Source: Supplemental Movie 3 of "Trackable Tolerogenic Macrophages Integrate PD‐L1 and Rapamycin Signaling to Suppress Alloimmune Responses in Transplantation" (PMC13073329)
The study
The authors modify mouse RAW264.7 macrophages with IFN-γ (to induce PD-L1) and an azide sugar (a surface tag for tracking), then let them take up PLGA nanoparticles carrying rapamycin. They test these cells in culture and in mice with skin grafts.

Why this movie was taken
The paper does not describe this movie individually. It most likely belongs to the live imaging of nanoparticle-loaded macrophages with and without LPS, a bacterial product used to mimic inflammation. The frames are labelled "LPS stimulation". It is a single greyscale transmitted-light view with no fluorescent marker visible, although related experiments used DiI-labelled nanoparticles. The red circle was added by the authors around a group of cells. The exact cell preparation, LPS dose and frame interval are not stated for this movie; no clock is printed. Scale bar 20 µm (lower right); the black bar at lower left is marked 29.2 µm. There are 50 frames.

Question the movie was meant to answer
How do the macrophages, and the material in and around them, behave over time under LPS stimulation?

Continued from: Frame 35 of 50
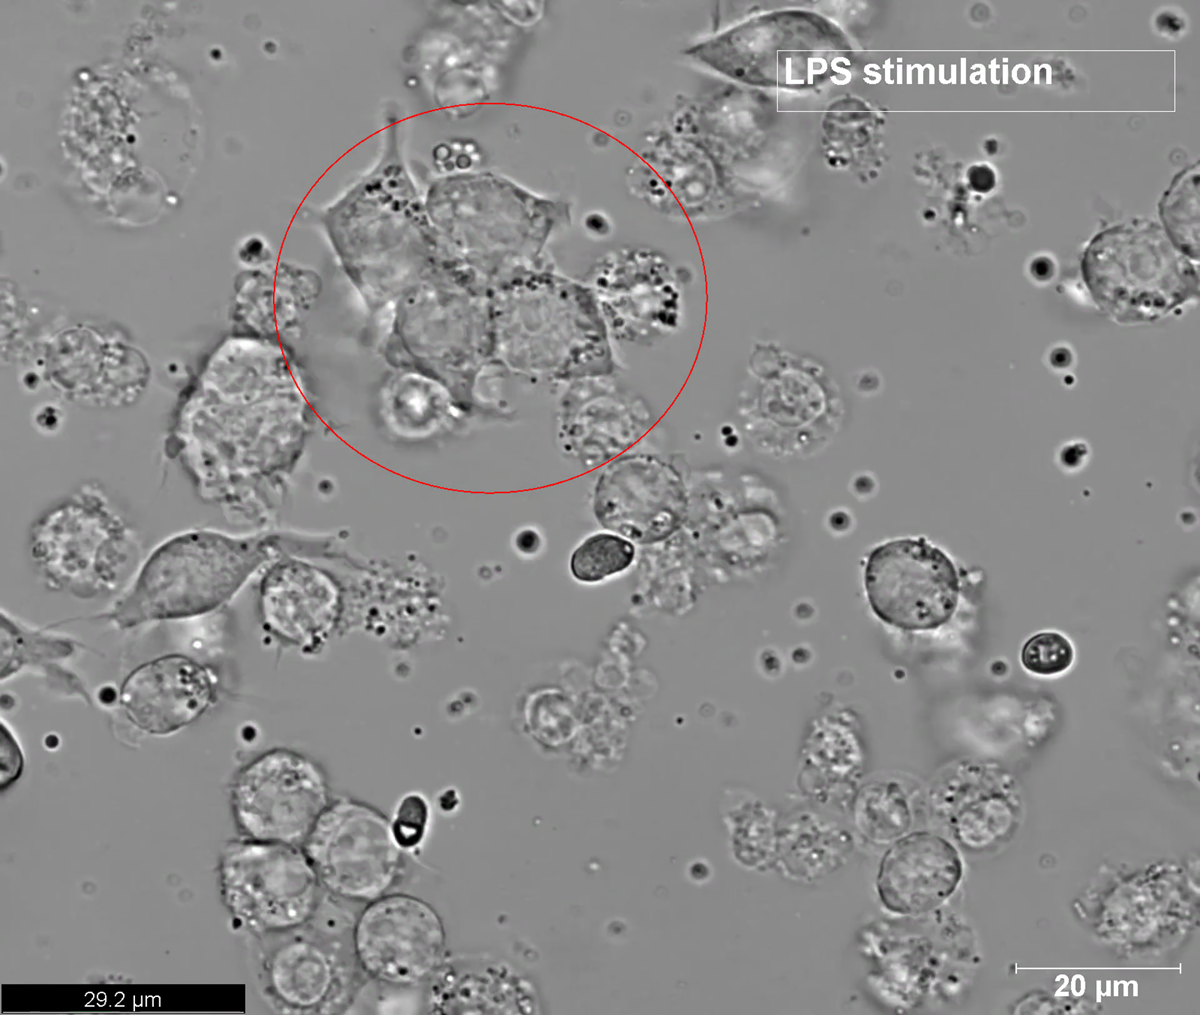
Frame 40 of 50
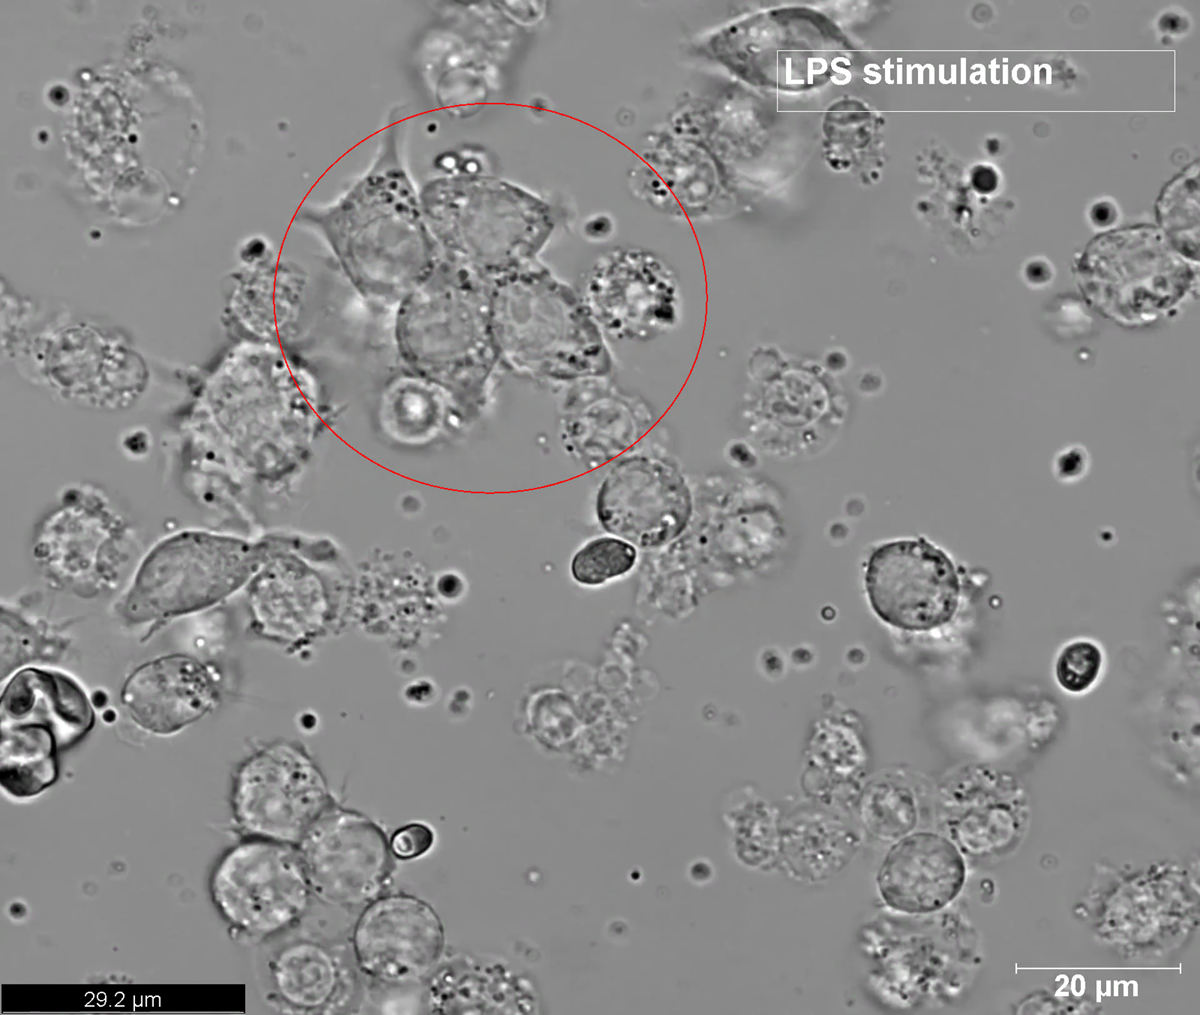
The joined macrophage makes another attempt toward the circled group, and it too fails to hold. Within two or three frames it spreads, regrows fine side fibres and pushes a short, dark process toward the bright round body, then draws it back to a stub. Repeated probing suggests actin protrusion still works but new adhesions do not mature. It remains one body, with no border marking the former smaller cell. Dark granules become visible in its thin rear flap; at least one carries dye, and it may have been carried there or revealed by flattening.

The elongated cell shortens its left tail, losing most of the fine fibres there, while its frayed opposite process thickens into a blunt club over its partner. Neither cell visibly engulfs the remains.

In the circle, the upper-left cell draws its side corner into a longer spike. The lower-left cell's side edge smooths, and the lower-right cell tapers, keeping inclusions at its upper edge and outer corner.

A glassy, lobed body slides in from outside the view. In the companion fluorescence movie it is among the brightest objects in the field, so it is probably a large clump of polymer and dye that no macrophage has taken in. No intact macrophage visibly lyses.

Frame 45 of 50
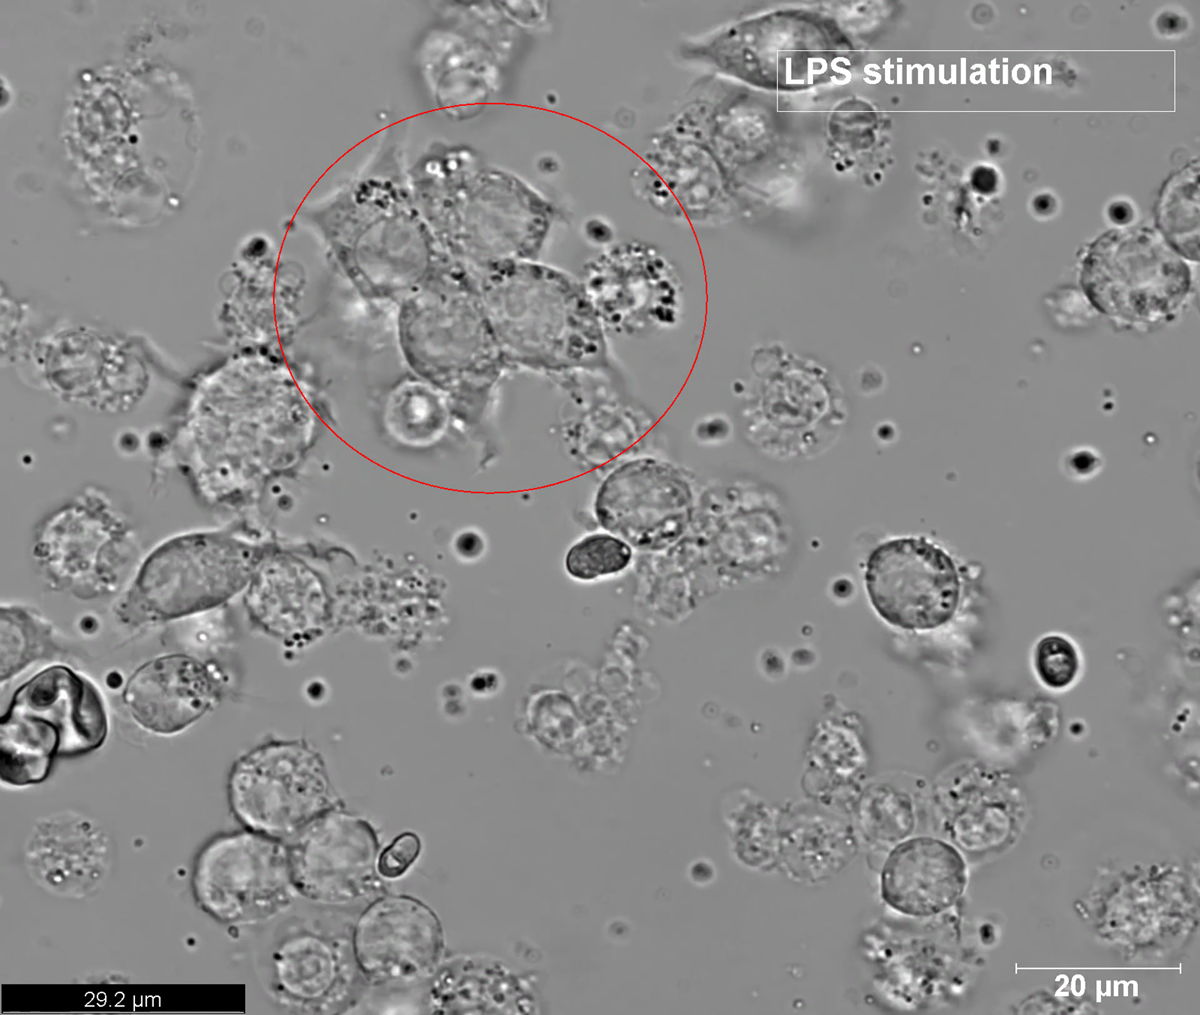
The circled macrophages spread again while staying joined, so their adhesion and actin machinery still work late in the movie. The upper-left cell flattens, its side spike broadening back into a sheet; its clear, probably nuclear, oval stands out as the inclusion cap darkens, perhaps through flattening or focus rather than new cargo. The upper-right cell extends a granular flap under the cluster of bright, dye-bearing droplets at its edge. This could begin phagocytosis, but the droplets may simply rest on the flap, so uptake is not shown. The lower-left cell lengthens its lower process past the bright round body into a thin, hooked tip. The lower-right cell draws in its taper and rounds, keeping its inclusions near the outer edge.

The joined macrophage shortens its granule-bearing rear flap without gaining ground. A drifting dark clump docks on its far edge for about three frames and is off again by the last, so contact with particles is readily reversible here. The elongated cell's club thins into a curved, frayed strand; neither it nor its partner visibly engulfs the remains.

A loose granular body drifts in near the trio, so it is not local lysis. No intact macrophage visibly bursts.

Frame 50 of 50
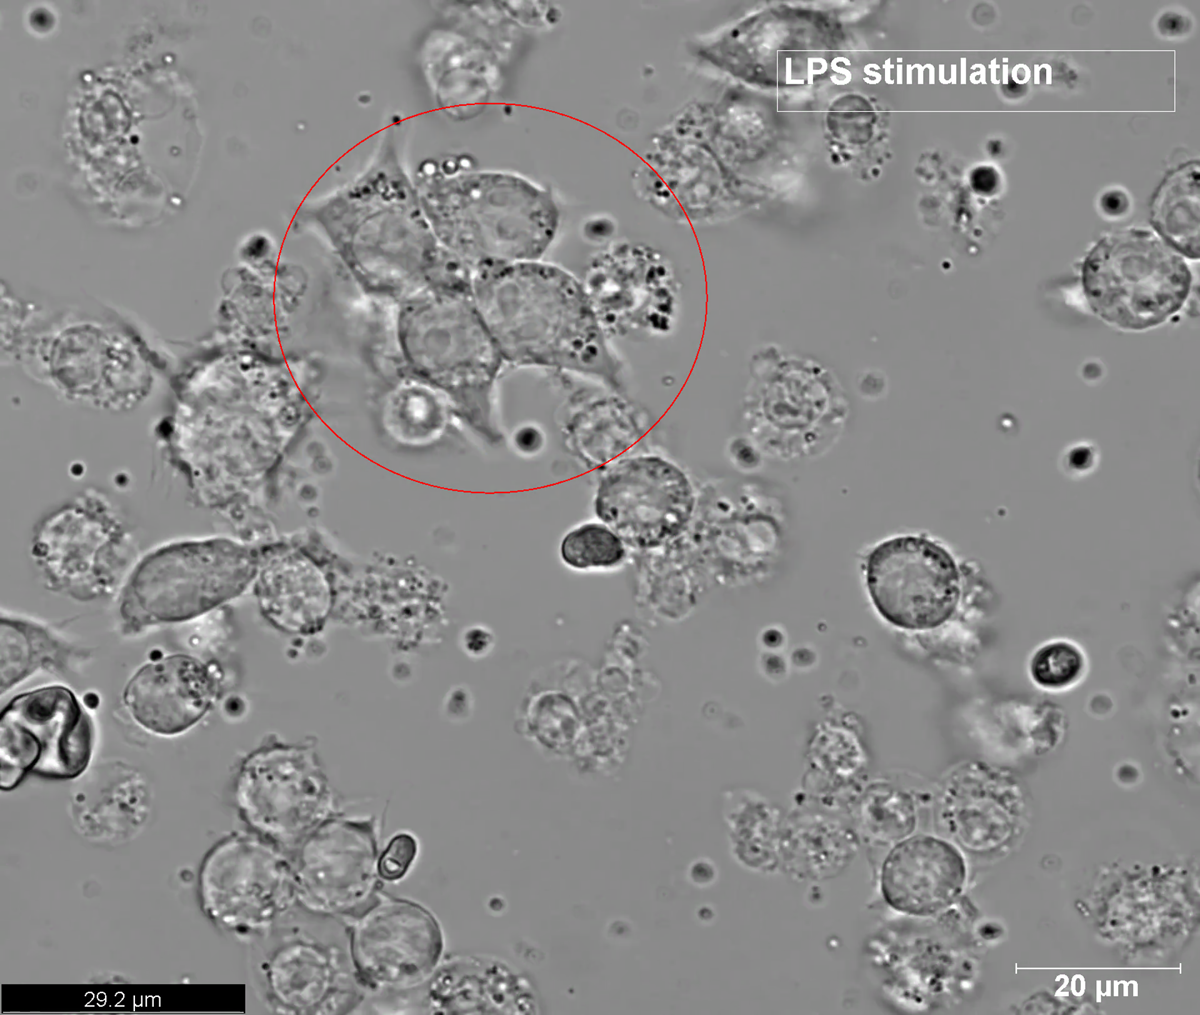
The circled macrophages end the movie still attached, motile and carrying inclusions. The upper-right cell's granular flap settles into a smooth edge beneath the dye-bearing droplets, which stay outside, so the possible phagocytosis did not proceed. The upper-left cell stretches its top process into a sharper point, and the lower-left cell's hooked tip straightens. The lower-right cell rebuilds its outer taper with inclusions at the base.

The joined macrophage narrows, then broadens without advancing, still as one body. A dark droplet appears at its far edge and stays for the last four frames, probably bound to the surface; internalisation is not shown. The elongated cell's curled strand retracts into a short, hazy flap over its partner. The partner still holds dark beads at its lower rim, and the remains persist unengulfed.

No intact macrophage visibly bursts or empties its inclusions across the movie. In the companion fluorescence movie, the dye in the upper-left cell's cap does not fall, nor does that in the lower-right cell and its adjoining inclusion-rich body taken together. Many cells therefore tolerate these conditions and keep labelled cargo. The untreated companion cells also keep moving and hold labelled cargo, so no LPS effect stands out from one field each, and the dye does not report rapamycin itself.

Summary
Macrophages move by pushing actin-rich protrusions forward, anchoring them and contracting, while internal vesicles ride microtubules or are displaced as the cell changes shape. No clock or interval is given, so times are frame numbers. At frame 1 the culture already mixes intact macrophages with granular remains, probably of dead cells. By frame 12, circled neighbours spread and round out of step, suggesting local control of each cell. Outside the circle, a large macrophage and a smaller one lie pressed together until about frame 18. The smaller one sends a process toward the group by frame 24, the border between them fades, and by about frame 29–31 they share one outline; a second process fails by frame 40. In the circle, the upper-left cell's inclusions tighten into a cap by frame 5, which then stays at the base of its top process to frame 50, while the lower-right cell's inclusions shift between its upper edge and outer corner. Around frame 45 the upper-right cell extends a flap under a cluster of droplets without visible uptake by frame 50. The four main circled macrophages end attached, reshaping and still carrying inclusions, and no intact macrophage visibly bursts.

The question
The movie answers this partly, and the paper's companion movies help. Under the labelled LPS condition, intact macrophages keep remodelling and exchanging contacts (frames 5–50), and the circled cells redistribute inclusions without visibly emptying them (compare frames 1, 12, 29 and 50). The fluorescence movie of this same field shows dye, probably DiI, in about half of the inclusions in two circled cells, and no fall of that signal in the upper-left cap or in the lower-right cell with its adjoining body. Washed PLGA particles lose little DiI over a few hours (PMC8399891), so labelled cargo is probably retained, but neither rapamycin nor its release is measured. Free droplets, many of them dye-bearing, drift, touch cells or rest against them (frames 12, 45 and 50), and their uptake is not demonstrated. Cells in the untreated movie also reshape from frame to frame and hold labelled cargo. That field has few granular remains, but it is one denser field and the remains here are present from frame 1, so a toxic effect of LPS is not established.

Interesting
First, dye-bearing inclusions sit at the bases of protrusions in the circled upper-left and lower-right cells (frames 18, 29 and 50). Shape may steer vesicle position, or motors may. I am fairly sure of the pattern, not the cause. Labelled cargo and lysosomes, tracked with and without nocodazole, would help separate these; nocodazole can also alter contractility, so shape should be controlled.

Second, two macrophages become one visible body between frames 18 and 31, and the joined outline (about 200 µm²) is close to their earlier combined area (about 240 µm²). They may have fused, one may have engulfed the other, or one may lie over the other. I am fairly sure the border disappears and unsure which it is. A membrane marker and a nuclear dye, imaged in depth, would decide, and several LPS and untreated fields would show whether it depends on LPS.

Third, cell-sized oval bodies and a glassy, lobed body saturate the dye channel, yet no macrophage takes them in (frames 1–50). They are probably polymer–dye clumps too large to ingest easily. They would also dominate any whole-field fluorescence reading, so cargo should be measured cell by cell. I am fairly confident they bear dye, less so about their composition; filtering the particle stock, or imaging it without cells, would test this.

